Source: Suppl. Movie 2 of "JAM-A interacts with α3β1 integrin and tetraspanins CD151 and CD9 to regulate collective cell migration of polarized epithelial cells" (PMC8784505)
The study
The authors deplete the cell-cell adhesion receptor JAM-A in MDCKII cells, a polarized canine kidney epithelial line, and film how the cells migrate, alone or within a sheet, on different extracellular matrix proteins.

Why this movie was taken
It is the knockdown example for the single-cell migration assay; a companion movie shows a control cell. Cells were seeded sparsely. Doxycycline was added to switch on an shRNA against JAM-A. The cell expresses LifeAct-EGFP (green), which labels F-actin. Left: original video. Right: the same cell in grey with the TrackMate (ImageJ) analysis; the yellow line is the motility path and the purple circle is the blob used to track the cell. Confocal z-stacks were taken every 10 min for 10 h. The substrate is probably collagen-I, as in the matching figure, but the movie legend does not say so. No scale bar or clock is shown.

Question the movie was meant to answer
How does a single JAM-A-depleted cell move over 10 h, and what path does it take?

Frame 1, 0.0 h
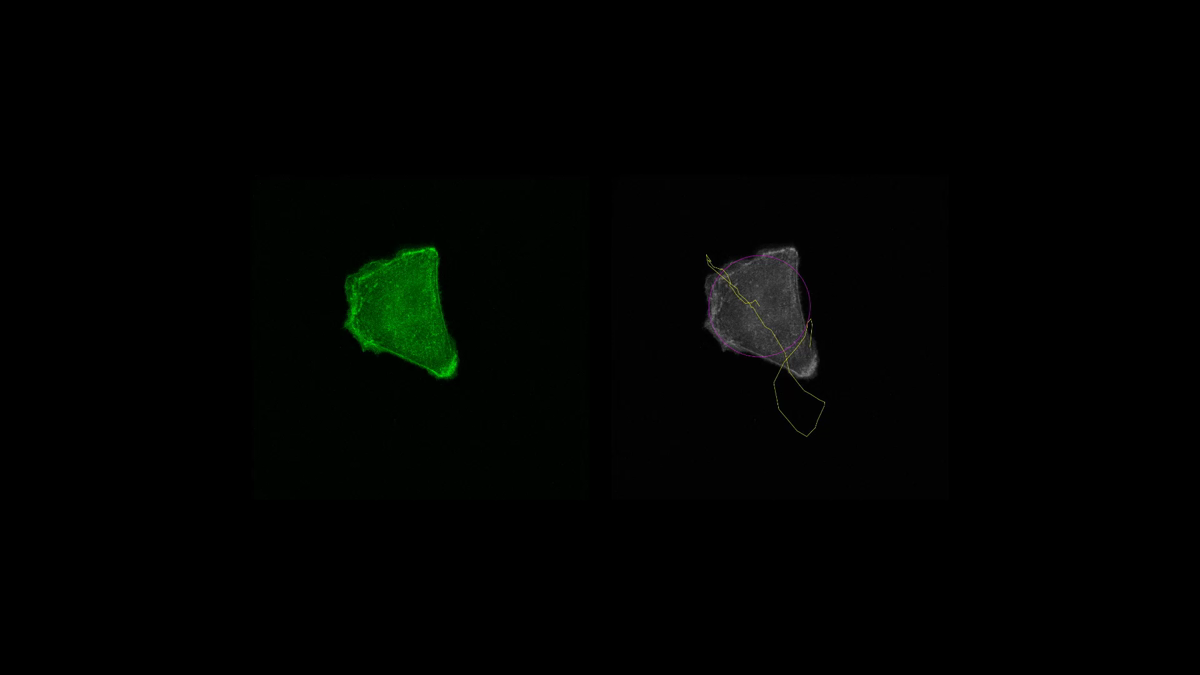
An MDCKII cell sits alone on matrix, so it must move using only its own actin and matrix adhesions. In crawling epithelial cells generally, Arp2/3-branched actin pushes out a lamellipodium, integrins anchor it, and myosin II pulls the body forward and releases the rear. JAM-A is best known as a homophilic receptor near tight junctions, but in other work it also influences integrins and Rap1 signalling. With no neighbour to bind, this assay asks whether losing JAM-A changes motility independently of cell-cell contact. The knockdown itself is not visible here, and the effect can only be judged against the control cell.

The cell is already well spread and asymmetric. Along its broad side, LifeAct marks a thin, ruffled fringe with dense F-actin just behind it, probably a protruding lamellipodium. Two long sides taper toward a narrow, actin-rich corner; they are smooth, lined by F-actin bundles, and the longer one is bowed inward, as expected of contractile cables strung between adhesions, though neither myosin nor adhesions are labelled. That corner could be a retracting rear or a competing protrusion; one frame cannot decide. The overlaid track already shows the whole route, which doubles back and loops, so the cell's present polarity evidently does not last.

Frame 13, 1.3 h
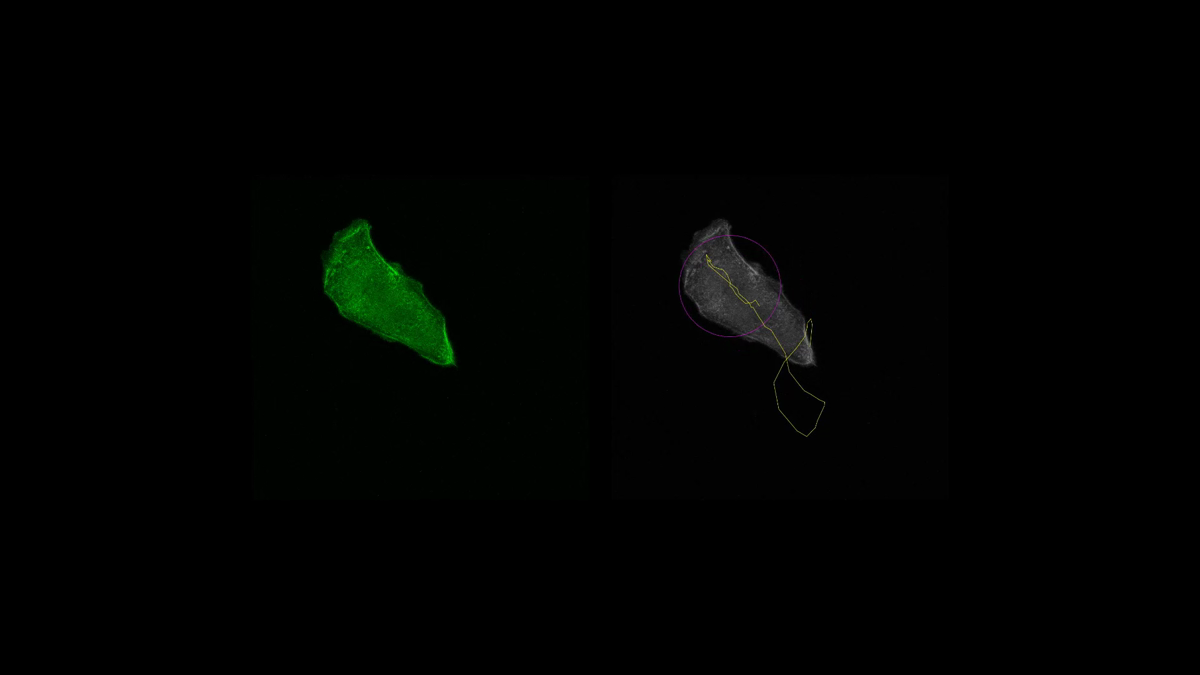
The cell commits to one axis and stretches along it: its front advances while the narrow corner barely moves. That corner now looks more like a trailing, still-anchored tail than a competing protrusion, though it could yet reverse.

Remodelling starts at the sides. A small protrusion breaks the long, bowed side by 0.2 h, and by 0.4–0.7 h the sharp corner at that side's far end has rounded off and withdrawn. Probably its adhesions let go and the cable strung from it was dismantled. From 0.7 h, LifeAct marks a ruffled lamellipodium concentrated at the end opposite the tail, with short actin streaks behind it, perhaps bundles at young adhesions. A new concave, actin-lined side forms behind this front by 1.1–1.3 h, probably confining protrusion to the front.

At the tail, the dense actin patch thins to an edge bundle. Protrusion is thus outpacing rear release, so the tracked advance is partly elongation rather than whole-cell translocation.

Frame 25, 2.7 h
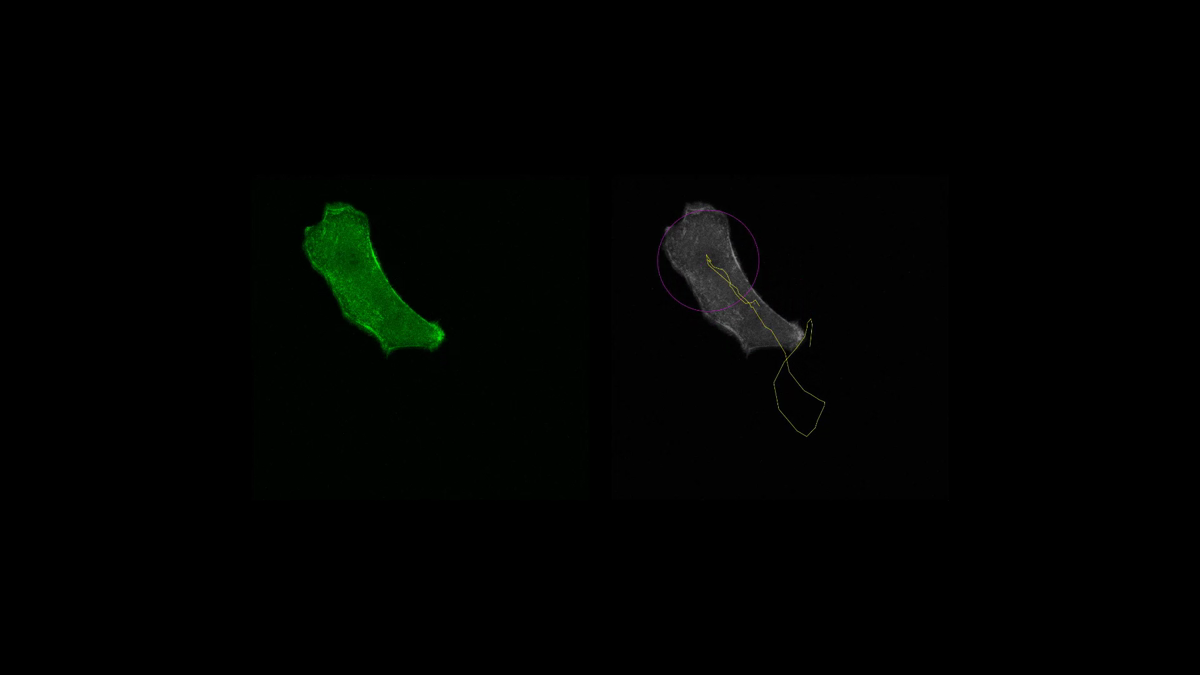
The cell now translocates rather than only stretching: its front keeps advancing while the tail, nearly still until about 1.8 h, follows. From 2.0 h the tail loses its broad, sharp edge and draws in, and LifeAct condenses into a dense knob at its tip. Probably actomyosin is gathering there as adhesions give way, but slow withdrawal suggests that some still hold.

The flanks behave differently. On one, the small ruffles subside and by 2.2–2.7 h a continuous F-actin bundle lines a smooth, inward-bowed edge, consistent with tension suppressing protrusion. The other keeps ruffling, then forms a second pointed corner near the rear, with a concave edge spanning to the tail knob; both points are probably anchored.

At the front, the lamellipodium divides into two lobes with a notch between them by 2.7 h, so protrusion is less unified. The tracker has nearly reached the path's turning point, making this rear a candidate for the next front.

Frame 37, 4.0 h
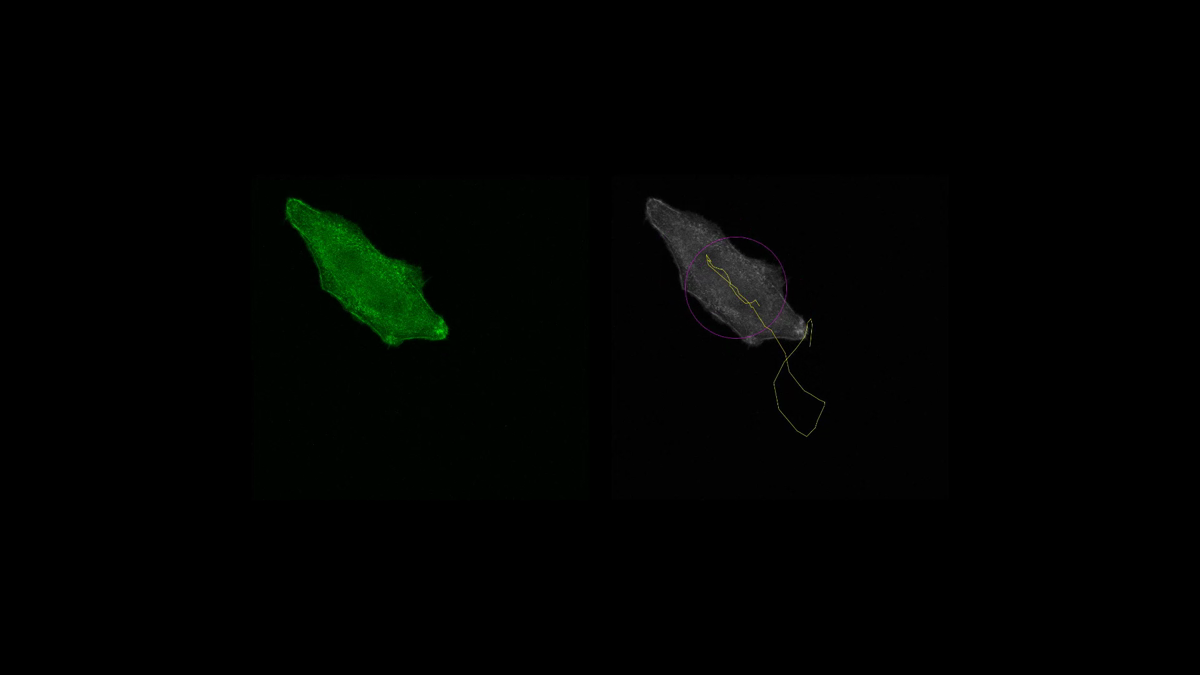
The cell stalls and begins to reverse polarity, redistributing its body between two ends that both stay extended. From 2.9 h one front lobe grows outward while its neighbour stops gaining ground, then flattens into the flank by 4.0 h. The remaining lobe is now a narrow, actin-edged point, more like a nascent tail than a broad lamellipodium.

The old tail stops withdrawing. Its LifeAct-rich knob extends a thin spike at 3.1 h, then a small ruffled fringe at 3.4–3.8 h. This corrects my reading of the knob as failing adhesion: it probably remained anchored and regained some protrusive activity.

The abrupt change comes between 3.8 and 4.0 h, when a thin, spiky sheet spreads from the bowed flank, about a third of the cell length ahead of the old tail. The flank's F-actin bundle, bright there at 3.8 h, still crosses the base of the sheet at 3.9 h and breaks up only by 4.0 h. Protrusion, probably Rac/Arp2/3-driven, therefore began beyond an existing bundle rather than after its loss. The opposite flank becomes angular and bundle-lined. The tracked spot jumps rearward by about a sixth of the cell length, but the centre of the cell's outline hardly shifts, so this step is not translocation.

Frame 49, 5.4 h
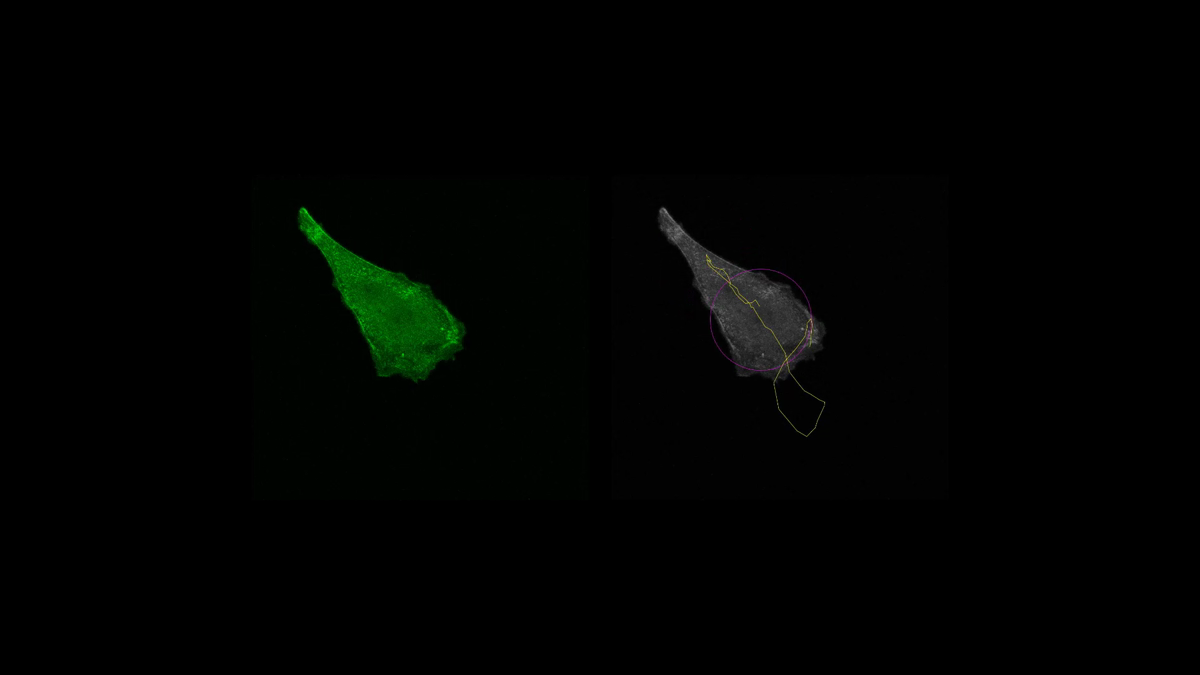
The cell completes its reversal: the old rear becomes a broad leading edge and the old front becomes its tail. The flank that bulged at 4.0 h loses its spiky fringe by 4.3 h but stays convex, so the cell body fills the bulge without turning it into the leading edge. Instead, the two rear corners found the new front. Both gather dense F-actin and spikes by 4.5 h, then push thin ruffles beyond that actin from 4.7 h, probably as branched actin assembles over existing adhesions.

The concave F-actin bundle between the corners persists to 5.2 h, apparently holding that edge back. By 5.4 h it is gone and a ruffled lamellipodium fills the gap, merging the two protrusions into one convex front. Loss of tension there could have permitted this, or growing protrusion could have dismantled the bundle.

Meanwhile the opposite end narrows from about 4.7 h, but its tip withdraws clearly only after 4.9 h, with LifeAct concentrated behind it, probably contractile actin. With front advance and rear retraction now coupled, the tracker's movement increasingly reflects true translocation.

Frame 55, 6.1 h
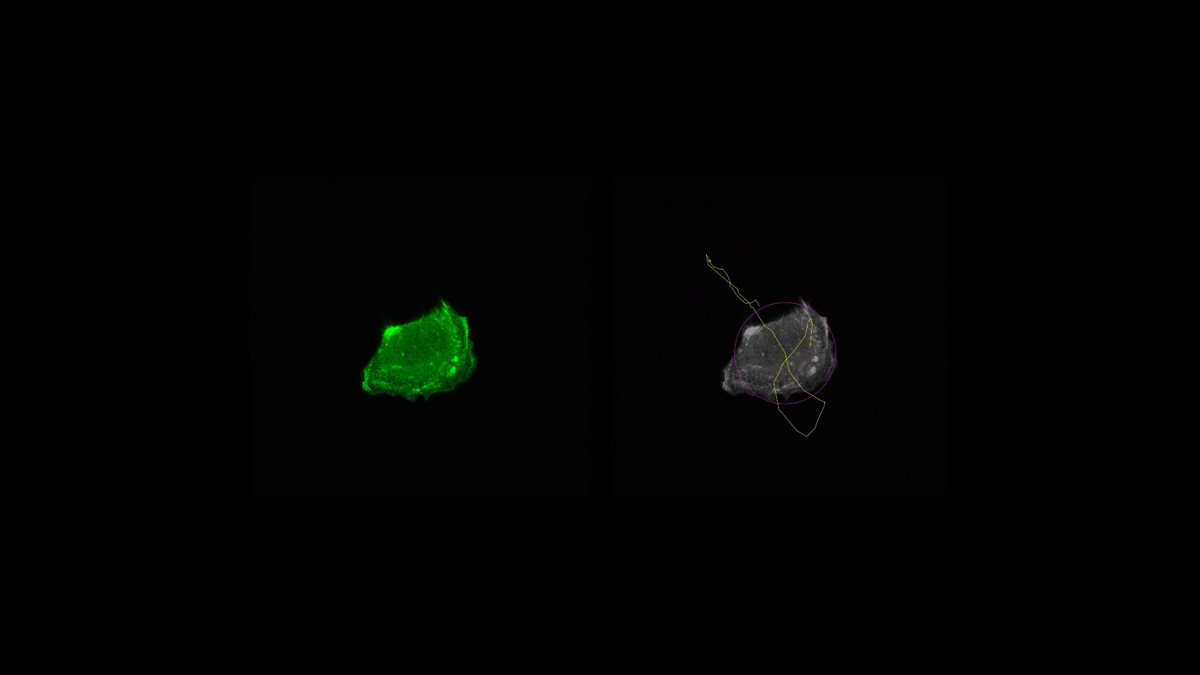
The cell finally frees its rear, in one abrupt step. Up to 6.0 h the front spreads into a broad, ruffled fan, with F-actin arcs behind its lamellipodium, while the tail thins to a strand. The tail tip is not fixed: from 5.4 to 6.0 h it slides forward about twice as far as the front advances, so the cell shortens a little and its last adhesions are probably already yielding. A small ruffle at the tip at 5.6 h soon subsides, so its residual protrusion fails. Both concave flanks become smooth and F-actin-lined, and by 6.0 h LifeAct brightens along the tip, consistent with tension against the last adhesions.

Between 6.0 and 6.1 h the whole tail disappears into the body, and the cell's spread area falls by about a quarter. The front scarcely moves, so adhesions probably failed and stored tension recoiled the strand. A dense F-actin knob on the new, short rear is probably its collapsed remnant. The tracker's latest step largely reflects this recoil.

The compact cell retains spiky corners and front ruffles, but its long axis is lost, perhaps freeing it to turn.

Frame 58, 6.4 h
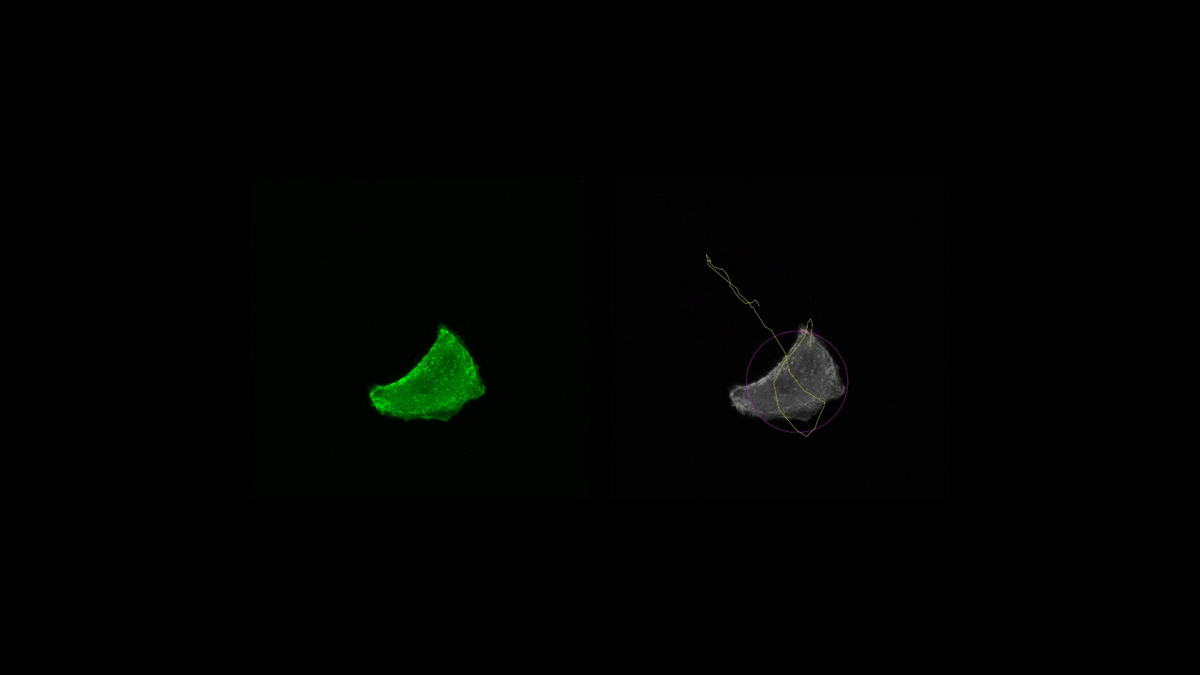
The cell keeps roughly its heading and rebuilds its rear, now moving as a crescent with its long axis across the direction of travel. Tail release has therefore not made it turn, as I suggested at 6.1 h. Instead the rear catches up, its middle moving forward about twice as far as the front, and the cell keeps contracting: its spread area is now some 40% below that at 6.0 h, while LifeAct per unit area has risen by about a fifth, as expected if the body thickens or its actin condenses.

The dense F-actin knob left by the tail does not persist. By 6.3 h it has flattened into a bright band along the back edge, with short spikes that may be retraction fibres. By 6.4 h this band has thinned into a continuous F-actin lining along a smooth, deeply concave rear. Probably the collapsed tail actin was partly reused or disassembled, while myosin tension pulled the edge inward between the two side corners. Both corners draw in too, but less than the edge between them, consistent with some remaining adhesion there.

The front advances behind thin ruffles, with an F-actin arc behind them, and a new point forms at one end. The shape resembles that of crawling keratocytes, but whether it is stable remains open.

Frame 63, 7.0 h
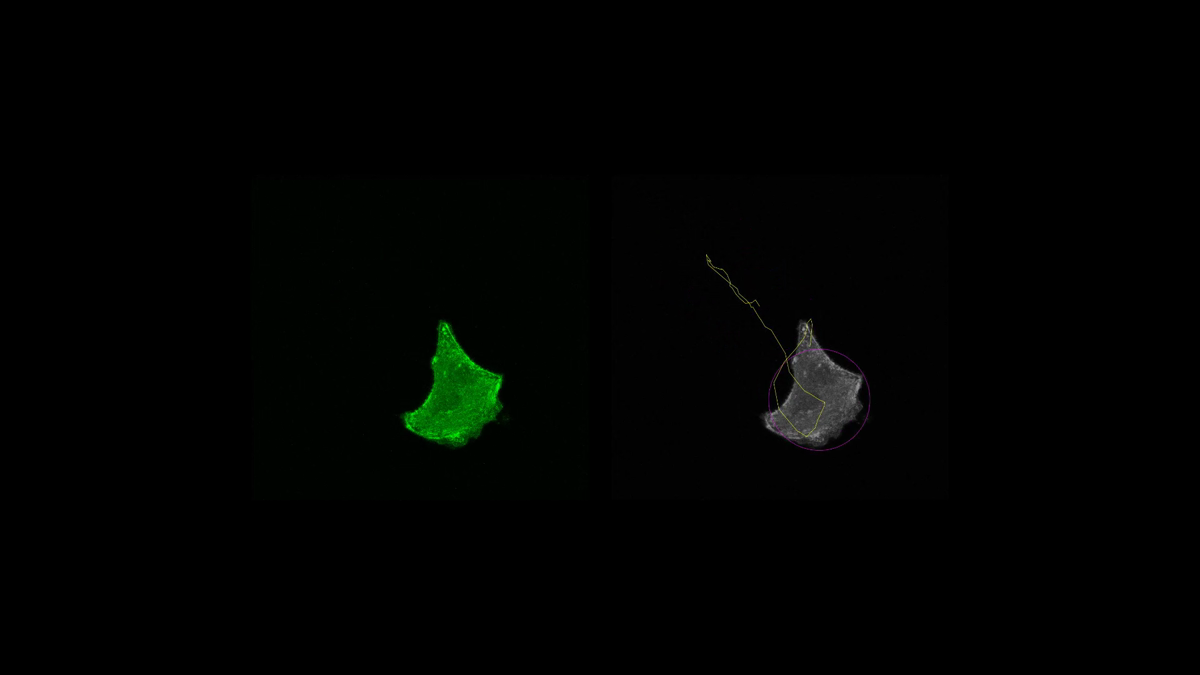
The cell loses its crescent and grows a tail again, because one rear corner now stays put, probably anchored, while the rest of the body moves away. That corner had drawn in up to 6.4 h; it then pushes out a thin rounded lobe at 6.6 h that is gone by 6.7 h, and its tip hardly shifts afterwards. The region behind it is drawn out into a narrow tail dotted with LifeAct puncta, perhaps actin at remaining adhesions. The front-side edge beside it flips from convex to deeply concave by 6.6 h and becomes lined by an F-actin bundle, probably a contractile cable strung to a newly sharpened corner. The keratocyte-like shape was therefore transient.

The opposite rear corner instead draws forward, then rounds off with a faint fringe by 7.0 h, so its adhesions probably yield or turn over more readily. Between the two forward corners, ruffles advance past the F-actin arc, which breaks up along part of the front by 7.0 h. The tracker's step is thus part translocation, part stretching, and it nears a sharp bend in the path.

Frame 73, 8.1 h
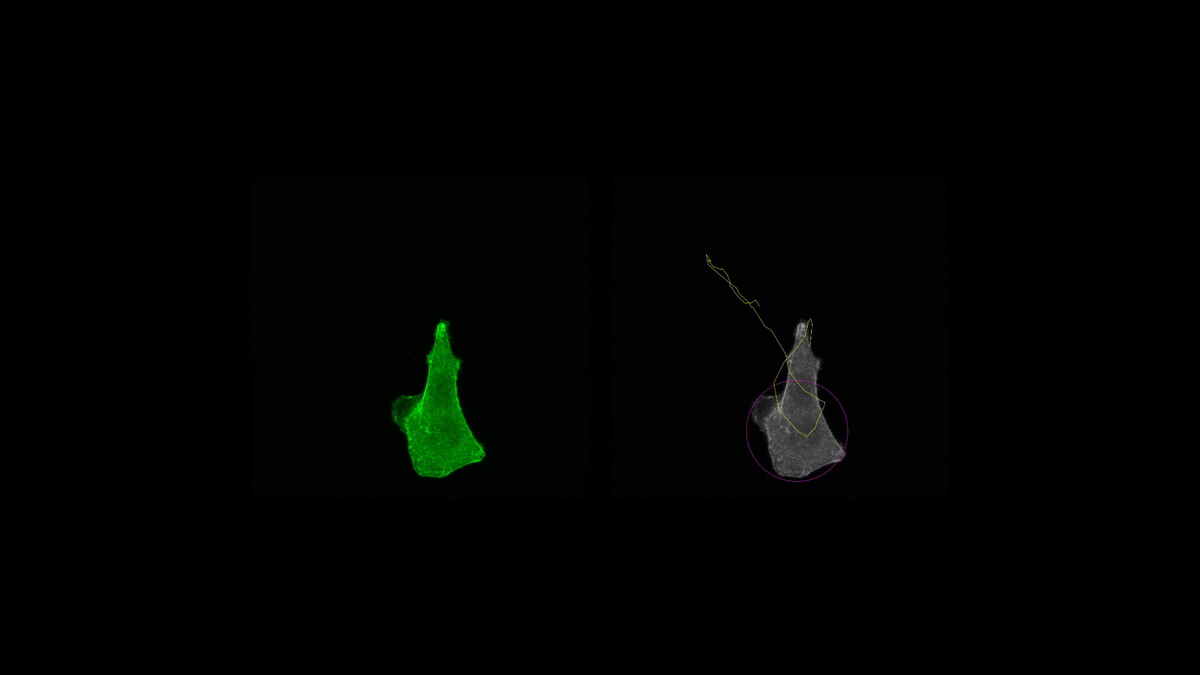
The cell turns by splitting its front and re-elongating along a new axis, with the old anchored corner as its tail. At 7.2 h one broad ruffled front still spans the two forward corners. By 7.3 h it is divided by a concave edge, which F-actin lines by 7.5 h. One prong pushes out near the old rear corner, which withdraws. This advance ends by 7.6 h: the cell then stops lengthening and the prong gains no more ground. By 8.1 h the gap between the prongs has nearly filled, but the joined edge is smooth and F-actin-lined rather than ruffled, so it looks like a stalled front.

The tail first competes: its tip widens into a ruffle at 7.3 h, then narrows to a finger between smooth, F-actin-lined flanks. The tip withdraws only slightly, so this tracker step again mixes translocation with stretching.

Protrusion moves to one flank instead. A dense, spiky F-actin patch gathers at its shoulder at 8.0 h, and by 8.1 h a thin fan spreads from there, its LifeAct dim as expected of a thin lamella, while bright F-actin remains behind it. As at 3.9 h, protrusion starts beyond existing edge actin, so a bundle alone does not prevent it. The track ahead bends toward this side, making the fan a candidate front.

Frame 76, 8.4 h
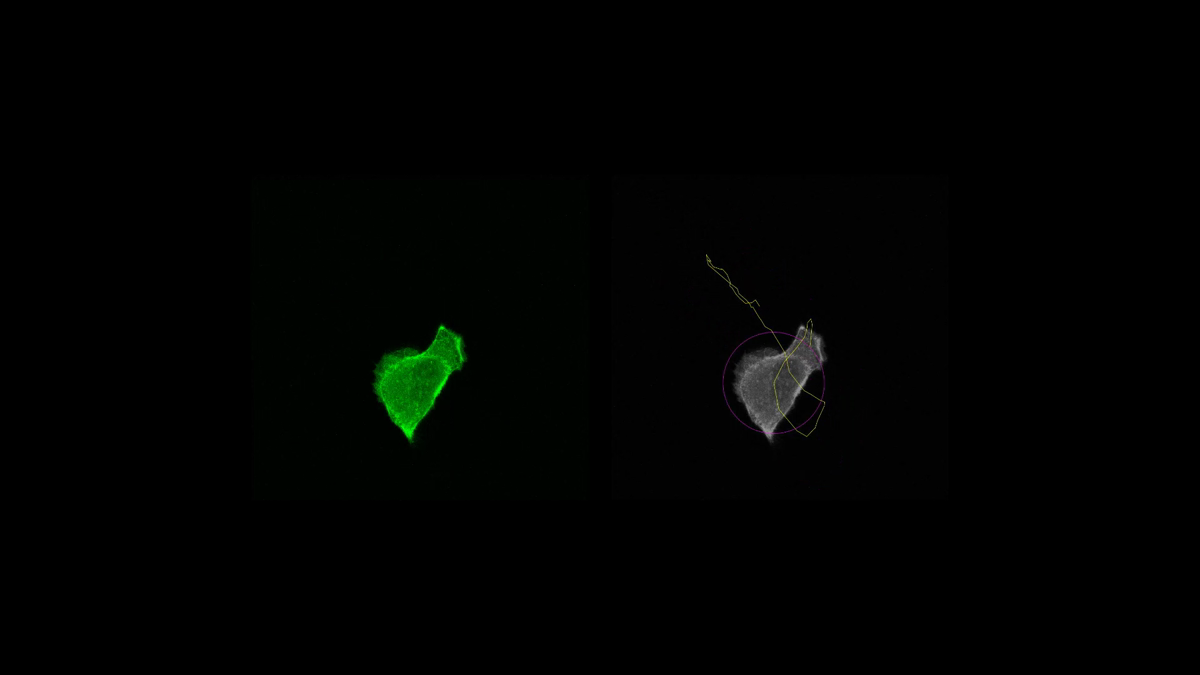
The cell abandons its newest front and turns toward the flank, where the thin fan seen at 8.1 h becomes a broad, ruffled lamellipodium. Retraction of the old front comes in two steps: by 8.3 h one forward corner has collapsed into a straight, F-actin-lined side, and by 8.4 h the remaining narrow end has drawn in to a LifeAct-rich point. Adhesions there probably failed under actomyosin tension. The fan meanwhile advances steadily, so the former front is becoming the rear while the new one is already established. F-actin thickens along the straight side opposite the fan, as expected of a contractile back.

The old tail tip hardly moves, so it is probably still anchored, but the tail behind it shortens and widens. Its small side ruffles grow into a lobe edged by a dense actin band, bounded from the body by an F-actin arc. Two protrusive regions thus compete again, and the tracker's large step combines front collapse with real advance.

